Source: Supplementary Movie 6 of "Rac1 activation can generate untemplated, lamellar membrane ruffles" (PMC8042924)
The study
The authors combine lattice light-sheet microscopy with a photoactivatable form of the small GTPase Rac1 (PA-Rac1), switched on by 445 nm light, to study actin-driven membrane protrusions on the dorsal (upper) surface of cultured human RPE1 cells.

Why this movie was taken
It belongs to experiments in which the same cell is photoactivated several times in sequence, with the activating light turned off in between. Cells transiently express mCherry-tagged PA-Rac1, which is membrane localized; the single greyscale channel is taken to be this signal. One panel shows a close-up of part of a cell. The activating light is wide-field, so it is not limited to one spot; the frames shown carry no mark of when it is on or off. The printed clock runs from 0:00 to 3:18 (min:s) over 199 frames, about 1 s per frame, but a related figure montage gives frames every 4 s, so the true interval is uncertain. Scale bar 3 µm.

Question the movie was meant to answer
How do the shape, position and brightness of the labelled membrane change over time in a cell exposed to sequences of photoactivation?

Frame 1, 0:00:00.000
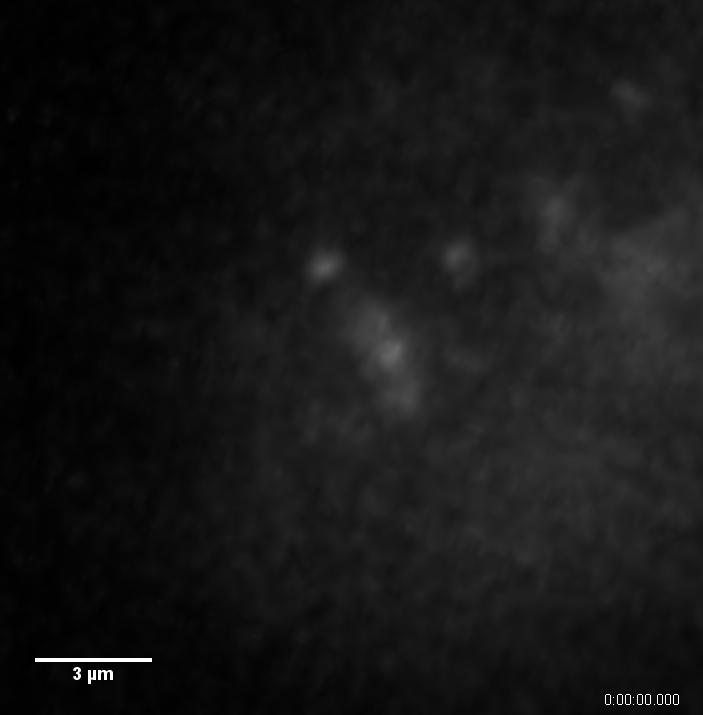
The system is the dorsal plasma membrane of an RPE1 cell and the actin cortex beneath it, which Rac1 can drive into sheet-like ruffles. In general, active GTP-bound Rac1 recruits the WAVE complex, which turns on Arp2/3; branched actin then grows against the membrane and pushes it outward. In PA-Rac1, a plant LOV domain masks the effector-binding surface of an active Rac1. Light at 445 nm loosens that domain and exposes Rac1, and in darkness the domain refolds within roughly a minute, so the same cell can be switched repeatedly. The experiment asks how the membrane responds to each round, and whether activation everywhere yields protrusion everywhere or only at certain sites.

The mCherry tag reports where PA-Rac1 sits, and so where membrane is, not whether Rac1 is active. At this moment most of the surface carries only faint, diffuse signal, consistent with a fairly smooth membrane. An elongated patch about 3 µm long and a few spots just under 1 µm across stand out modestly. These are probably small folds, stubby protrusions or vesicles, where more membrane is packed together, though locally concentrated PA-Rac1 is possible. No extended ruffle is evident, so the cell looks quiet here, but one frame cannot show whether the light is on.

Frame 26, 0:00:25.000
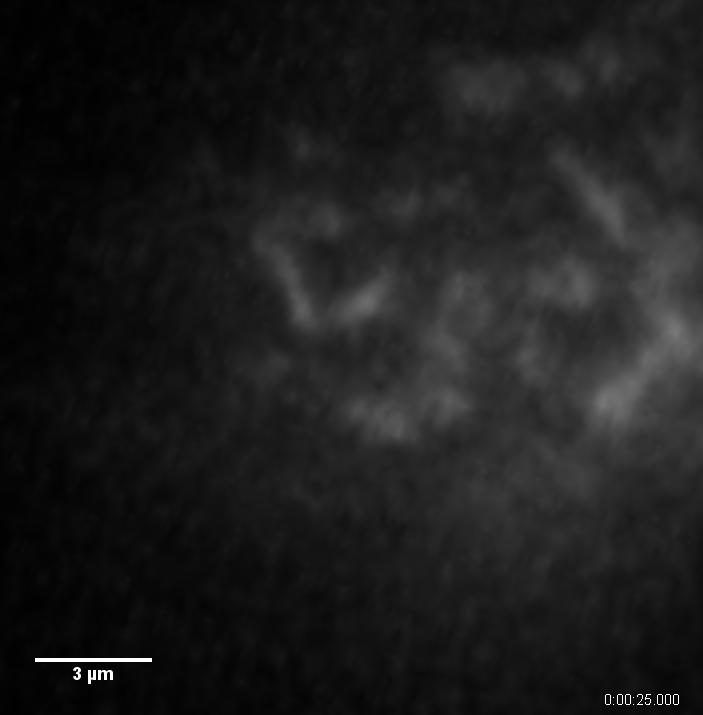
The dorsal surface has switched from quiet to active ruffling. The starting patch and spots fade within the first few seconds. By about 8 s on the clock the membrane raises a broken line of ridges several µm long, and from 12 s folds multiply around it. By 25 s the surface carries narrow ridges roughly 1–3 µm long, including two that nearly meet in a V, probably upright sheets seen edge-on with two membranes close together.

This onset fits Rac1 being unmasked and driving Arp2/3 branching, although the light state is unmarked and spontaneous ruffling is possible. Few folds hold their shape or place between samples a few seconds apart: arcs present at 21 s have largely gone or changed by 25 s. That suggests actin is assembled and dismantled quickly, though sheets bending out of the imaged plane would also seem to vanish. Ruffles stay clustered while neighbouring membrane remains diffuse, so if the wide-field light is on, something besides Rac1 activation, perhaps local actin regulators or cortical tension, probably limits where they form.

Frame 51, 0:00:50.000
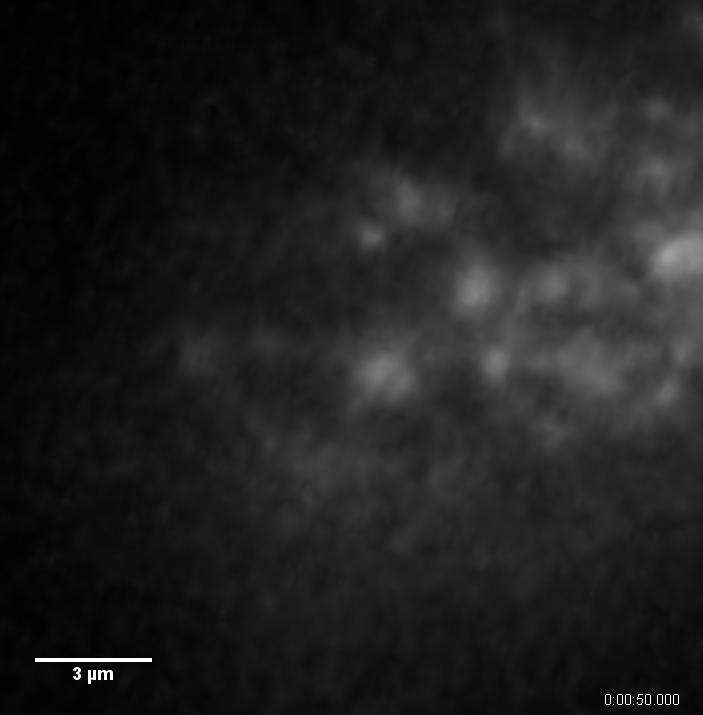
The dorsal membrane keeps ruffling, but its folds change from narrow ridges to compact patches, so activity is being reorganized rather than shut down. By 29 s the V-shaped ridges have given way to a loop about 2–3 µm across, which breaks into short segments by 33 s, when a ring about 1.5 µm wide also stands nearby. Such loops could be sheets curling into cups, as in macropinocytosis, but none is seen to close into a lasting vesicle. By 38 s most of these outlying folds are gone, and from 42 s rounded patches of roughly 1 µm dominate, mostly in the region that was already ruffling.

Ridges probably fold over or crumple as their branched actin is disassembled, while new actin pushes up others; tilting sheets blurred by the imaging could look similar. Falling Rac1 activity might favour this collapse, but continuing turnover through 50 s shows no clear return to quiet. The persistent clustering still suggests local limits on where membrane protrudes.

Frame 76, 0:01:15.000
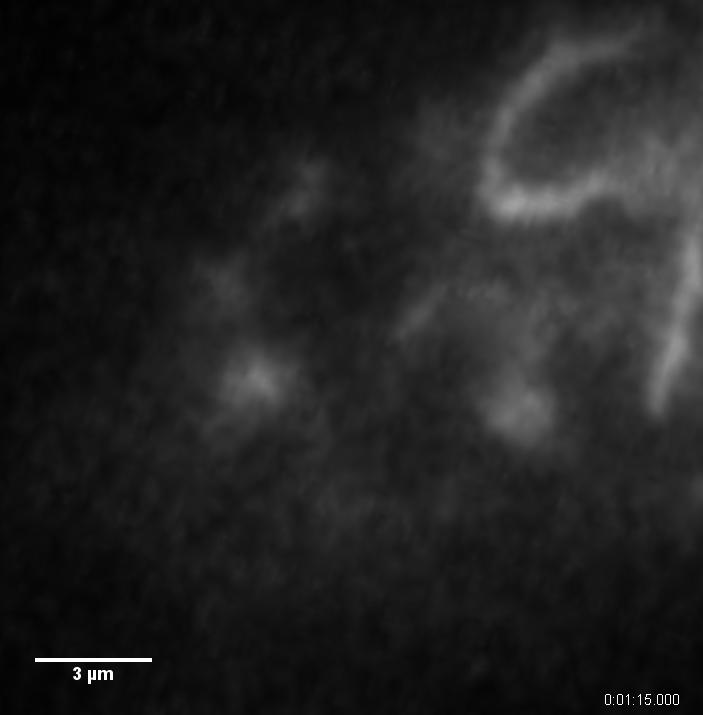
The dorsal membrane goes through a second build-up of ruffling and now organizes it into fewer, longer sheets. From 50 to 58 s the compact patches blur into a broad, mottled field, probably many low or tilted folds crowded together. Ridges then sharpen out of it at 62 s, including one about 2–3 µm long at the border of the active region, and by 67 s some link into continuous crests several µm long. Not every ridge joins a sheet: one short bright ridge rounds into a compact ball by 69–71 s and then loosens, while the border ridge spreads and condenses from 71 s into a patch that stays in place.

At 71 s two separate curved ridges face each other; by 74–75 s they join at one end, forming a hairpin about 4 µm across, beside a nearly straight ridge of roughly 5 µm. Neighbouring actin networks probably merge along a shared edge and lift one continuous sheet, which resembles an open macropinocytic cup, though closure is not seen; a single sheet rising into the imaged plane would look similar.

A new light pulse could explain this revival. Another movie of what appears to be the same cell is labelled laser on for much of this build-up, which favours that reading over Rac1 activity simply persisting.

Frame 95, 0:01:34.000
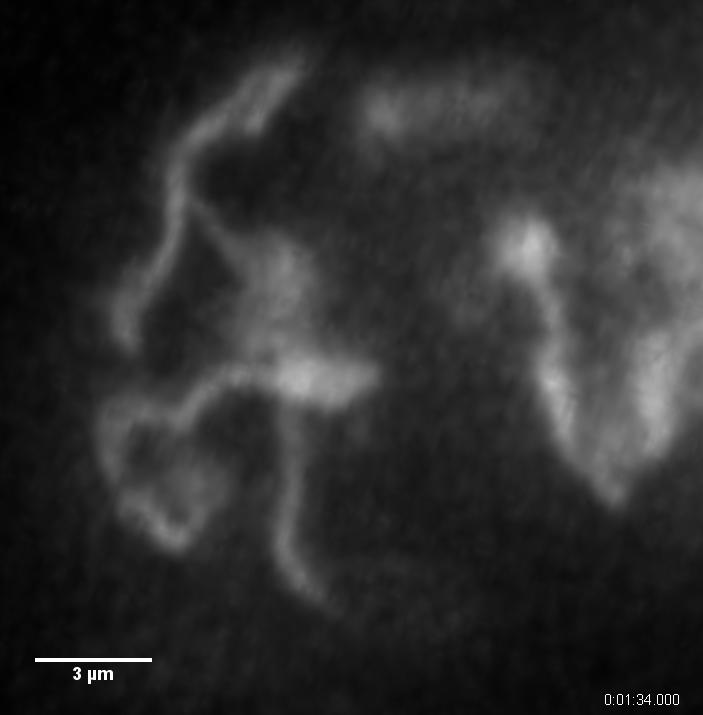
The dorsal membrane takes down its long sheets and then raises a wider, interconnected set of ruffles. The hairpin's crest blurs from 78 s and its outline is lost by about 83 s, leaving a diffuse patch that gives no sign of having sealed into a vesicle; the straight ridge beside it stays sharp until about 82 s. From 85 s a thin ridge rises on membrane that was dim moments before. By 88 s it spans roughly 10 µm, and by 94 s it is brighter and kinked, probably a sheet buckling as its actin grows or its base is pulled. Near it, the outlying patch that has stayed in place since 71 s puts out short ridges and becomes the hub of a branched network ending in a loop 3–4 µm across.

In the older active region, a cup-like arc about 2 µm wide fills into a compact patch between 88 and 91 s. Its rim may be crumpling inward or closing, but no separate vesicle is resolved.

This spread could reflect a fresh round of Rac1 activation or growth continuing from the last one. The light is unmarked here, and two labelled views of what appears to be the same cell disagree about when the laser went off. The long ridge weakens the earlier idea of tightly fixed sites, but the network grows from a spot that was already ruffled, so local limits seem to shift rather than vanish.

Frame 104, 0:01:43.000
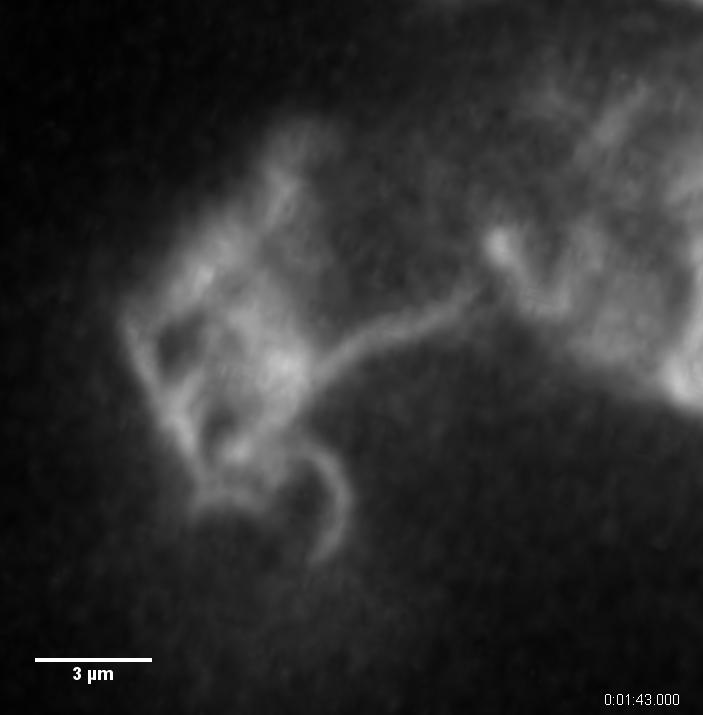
The dorsal membrane draws its spread-out ruffles into a compact mesh while still extending new sheet from the mesh's edge. By 97 s the lower part of the long ridge joins the looped network, so folds now wall off pockets about 2–3 µm across. From 98 to 103 s these pockets narrow to roughly 1–1.5 µm and the ridge shortens and thickens, probably as sheets lean together and their branched actin disassembles or is pulled in by myosin. The pockets resemble cups narrowing toward macropinocytosis, but they stay open, with no vesicle released.

Meanwhile a stub at the network's junction lengthens after 98 s into a ridge about 5 µm long, nearly reaching the older active region, while the free ridge below shortens and curls into a hook. In that older region, the V-shaped fold fills in and then becomes diffuse, probably by tilting or flattening.

Growth beside collapse suggests that local actin turnover, not just the global Rac1 level, sets each fold's fate.

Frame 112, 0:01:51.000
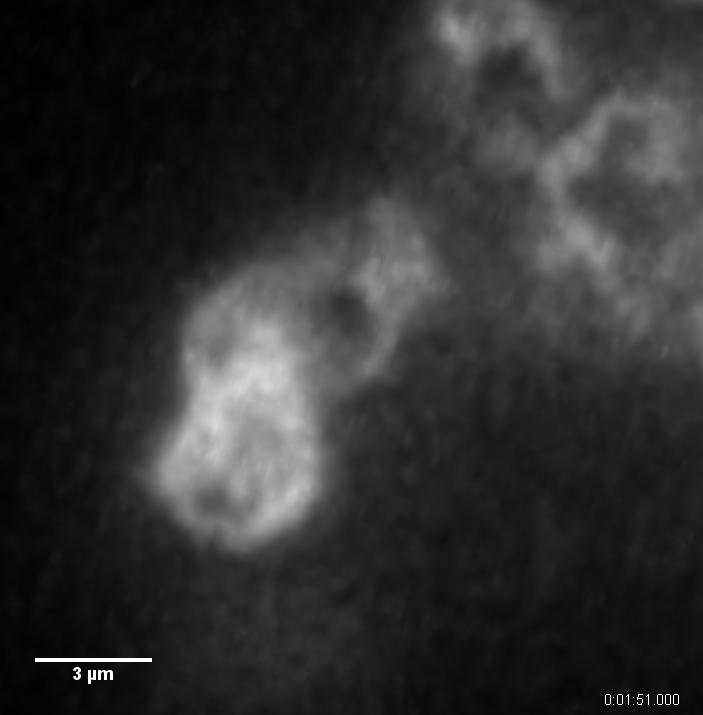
The dorsal membrane packs its mesh of ruffles into one dense mass while neighbouring regions raise new curved folds. By 104 s the upper pocket has largely filled, and by 106 s the hook has curled into a rounded patch. The outer ridge stays distinct until about 107 s, then merges with the rest. By 111 s the brightest part is a lobe about 4 by 6 µm, probably sheets folded over one another, stacking membrane as their actin disassembles or myosin draws them in; a broad sheet tilting flat could look similar.

The ridge reaching toward the older active region widens and shortens, bordering a new pocket that shrinks from about 2 to 1 µm. That fits cup narrowing, but no vesicle separates, so the filled pockets may simply have been covered by collapsing folds.

In the older region, the V-shaped fold is replaced by an open loop about 3 µm across, and another arc rises nearby from 107 s. Another movie of what appears to be the same cell is labelled laser off during this packing, so falling Rac1 activity is a likely cause. The new folds then suggest that some activated Rac1 lingers as the LOV domain refolds, or that spontaneous actin assembly continues.

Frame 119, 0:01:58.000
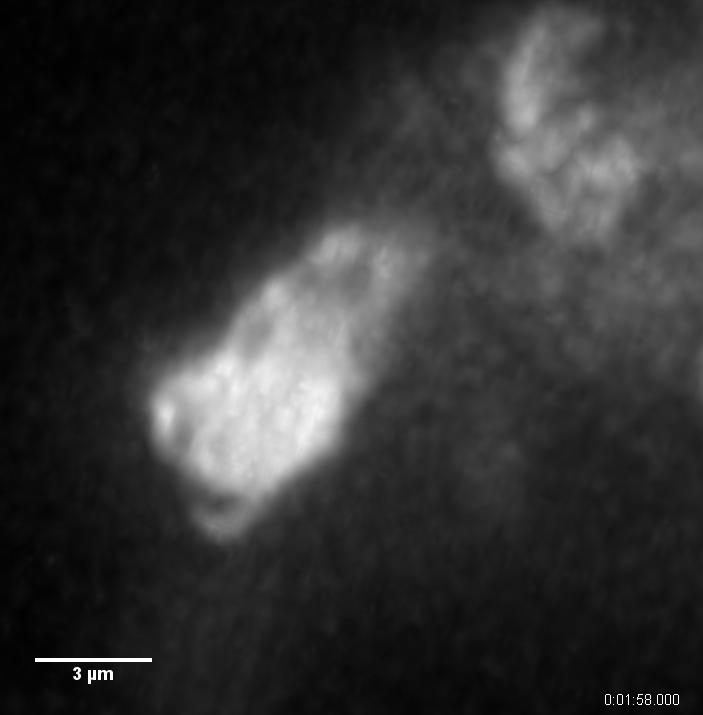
The dorsal membrane keeps gathering its ruffles into dense masses, now in both active regions, while still pushing out a small new sheet. The ridge bordering the side pocket swings against the main mass: the pocket narrows to a slit by 1:54–1:56 and is gone at 1:57, leaving one body roughly 8 µm long and brighter than before. This looks like sheets zipping together sideways, probably stacking membrane as their actin bends or is pulled in; more PA-Rac1 gathering there could add to the brightness. The slit-like closure fits folds leaning together better than a round cup sealing, and no vesicle is seen.

From about 1:53 a thin sheet emerges at the mass's far tip, reaches about 1.5 µm by 1:56, then curls back within a second or two around a pocket under 1 µm deep. In the older region, the two loops converge and are replaced by a single S-shaped fold at 1:56, which then compacts.

Compaction in both places could reflect waning Rac1 activity, but the new sheet shows actin assembly probably persists.

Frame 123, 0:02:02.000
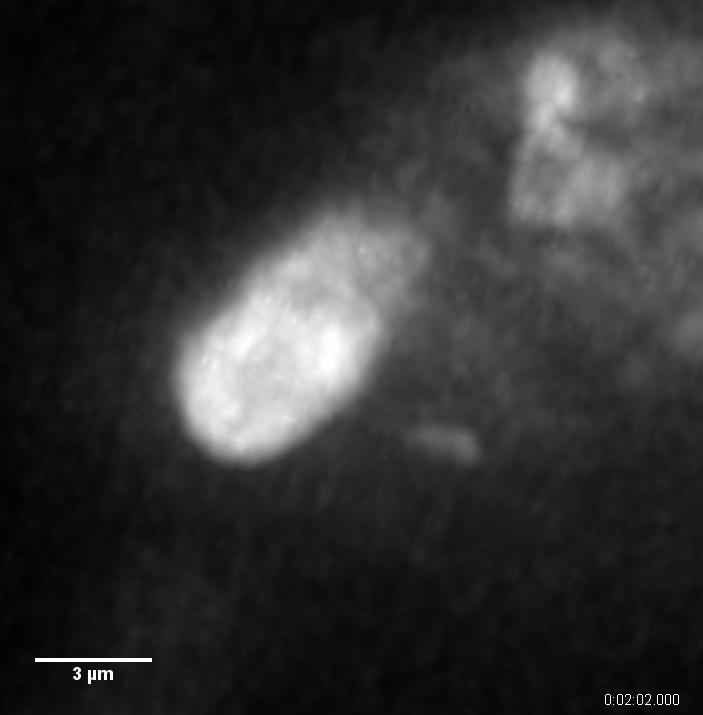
The dorsal membrane pulls its main mass of ruffles into a smooth, rounded body and begins a separate fold on nearby quiet membrane. By 1:59 the small sheet at the far tip has merged with the mass and its pocket has filled. The tip then draws back about 2 µm by 2:02, and the angular corners round off into an oval about 7–8 µm long. Retraction at one end with little movement at the other fits sheets folding inward as actin disassembles or myosin pulls, with membrane tension probably smoothing the outline.

From 2:00 the mass's brighter lobe shows a slightly dimmer centre inside a brighter border. This could be a cup or enclosed pocket, or just uneven stacking; no vesicle separates.

In the older region, the folds resolve into a knob of about 1 µm and a broader patch joined by a narrow neck. Meanwhile a faint spot beside the main mass at 2:00 becomes a ridge nearly 2 µm long by 2:02, so protrusion continues locally during compaction, probably through fresh actin assembly.

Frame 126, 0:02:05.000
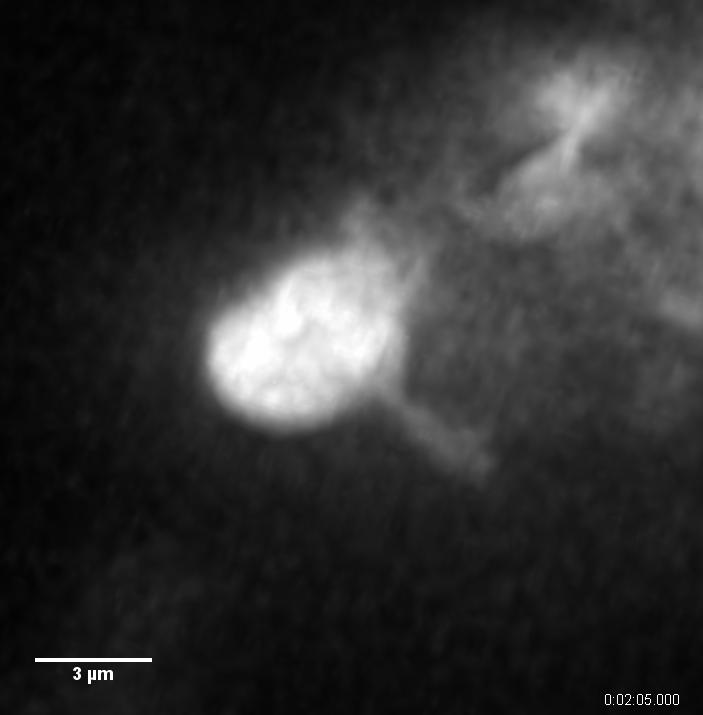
The dorsal membrane contracts its main mass of ruffles from both ends and links it to the young ridge beside it. The body shortens from about 8 to 5–6 µm by 2:05 and brightens, which suggests membrane is being crowded into a smaller, probably taller stack rather than returned to the flat surface; PA-Rac1 accumulation could contribute. The outer edge moves in about 1 µm, while the inner end withdraws further, mainly after 2:03, leaving thin strands that are probably folds still anchored to the cortex. The dimmer centre gives way to uneven mottling, favouring stacked folds over a lasting pocket.

The ridge grows mainly toward the mass, reaching about 3.5 µm and meeting it by 2:05. Fresh actin assembly could drive this, or the contracting mass could be pulling up the membrane between them.

In the older region, the knob spreads while the neck sharpens into a narrow crest, so remodelling continues there without matching compaction. That again points to local control of ruffle fate.

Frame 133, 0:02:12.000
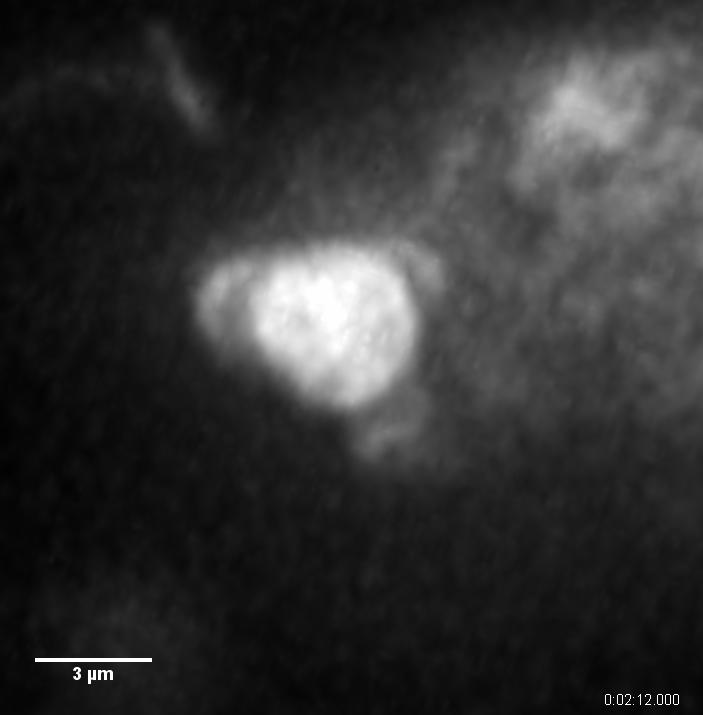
The dorsal membrane rounds its main mass into a tighter body while small sheets fold around its edges and a new ruffle rises on distant quiet membrane. The bright core shrinks from about 5 to just over 4 µm across by 2:12, probably as stacked folds are drawn together by actin disassembly, myosin pull or membrane tension.

At its outer end, a dimmer fringe appears from 2:06 and opens by 2:10 into a loop about 1.5 µm wide, which then narrows and partly fills. The fringe could be new actin-driven sheet or a fold left behind as the core withdraws; no vesicle separates. The side ridge swings toward the mass, shortens and curls, and the inner strand bends and merges, so both look more like flexible sheets than the cortical anchors I suggested.

The older region's crest fades into diffuse folds. From 2:10, a faint distant line brightens into a ridge about 3 µm long, extending a dim arc. Fresh Rac1 activation is possible, but this may be continuing local actin assembly.

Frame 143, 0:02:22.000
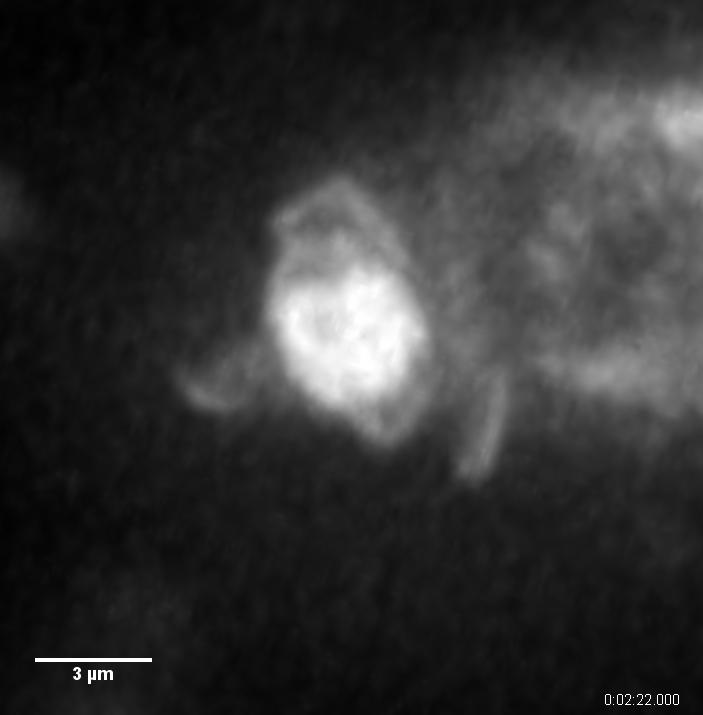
The dorsal membrane partly unpacks its main mass, switching from compaction to fresh sheet extension around it. The outer fringe folds in by 2:17, leaving a round body. A thin sheet then rises from a different side by 2:18 and opens by 2:20 into a loop about 3 µm wide with a dim interior. Meanwhile the bright core shrinks from just over 4 to under 4 µm. Renewed Arp2/3-driven assembly at the core's edge probably pushes this sheet out, drawing on stacked membrane, although folds springing open could look similar. The loop resembles a cup but has not closed.

The inner fold that I described as merging instead peels away from 2:14, lengthens and slides along the mass, becoming a free 3 µm ridge by 2:22. This fits actin growing at its leading end while its rear disassembles. The lower fold swings outward and curls into a hook.

The distant ridge flattens and is largely gone by 2:17, while the older region rearranges into patches around a dimmer centre. Such mixed fates again suggest local control, though a new light pulse remains possible.

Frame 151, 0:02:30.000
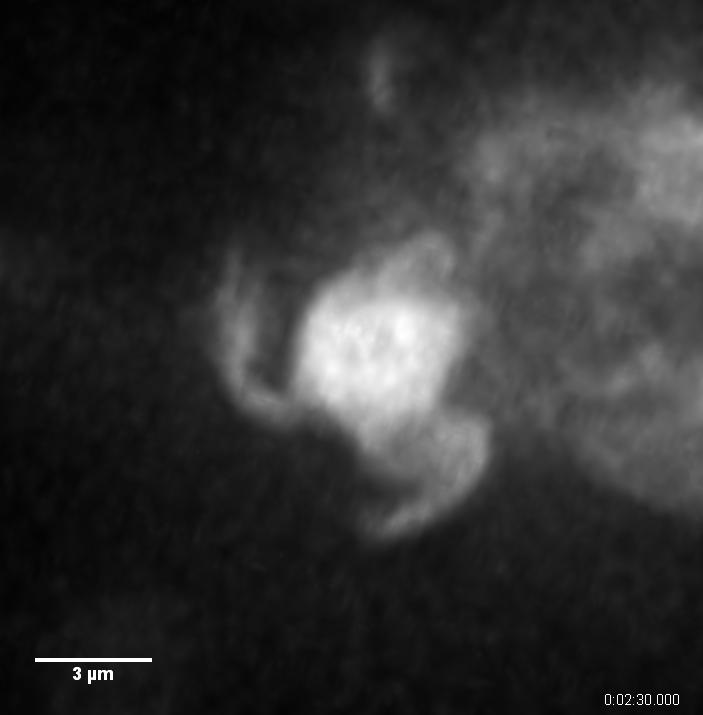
The dorsal membrane stops compacting its main mass and builds curved sheets from its flanks. The bright core holds at about 4 µm across and shifts roughly 1 µm toward the older active region. The loop on its outer side sinks and fills by 2:26 into a dim cap, with no vesicle seen, so it more likely folded down than sealed.

The lower hook lengthens from about 2 to nearly 5 µm, mostly after 2:26, and curves up beside the core. That is fast for filament growth at one tip, so actin assembly probably spreads sideways along the fold, or more sheet rises into the imaged plane. The ridge that had seemed free meets the mass's lower fold by 2:25; together they form a bent sheet, whose inner angle fills into a lobe by 2:29, probably by tilting or folding over.

The older region's crests blur while a short ridge appears on distant quiet membrane at 2:29. Renewed Rac1 activation could explain the growth, but the mixed fates still require local control.

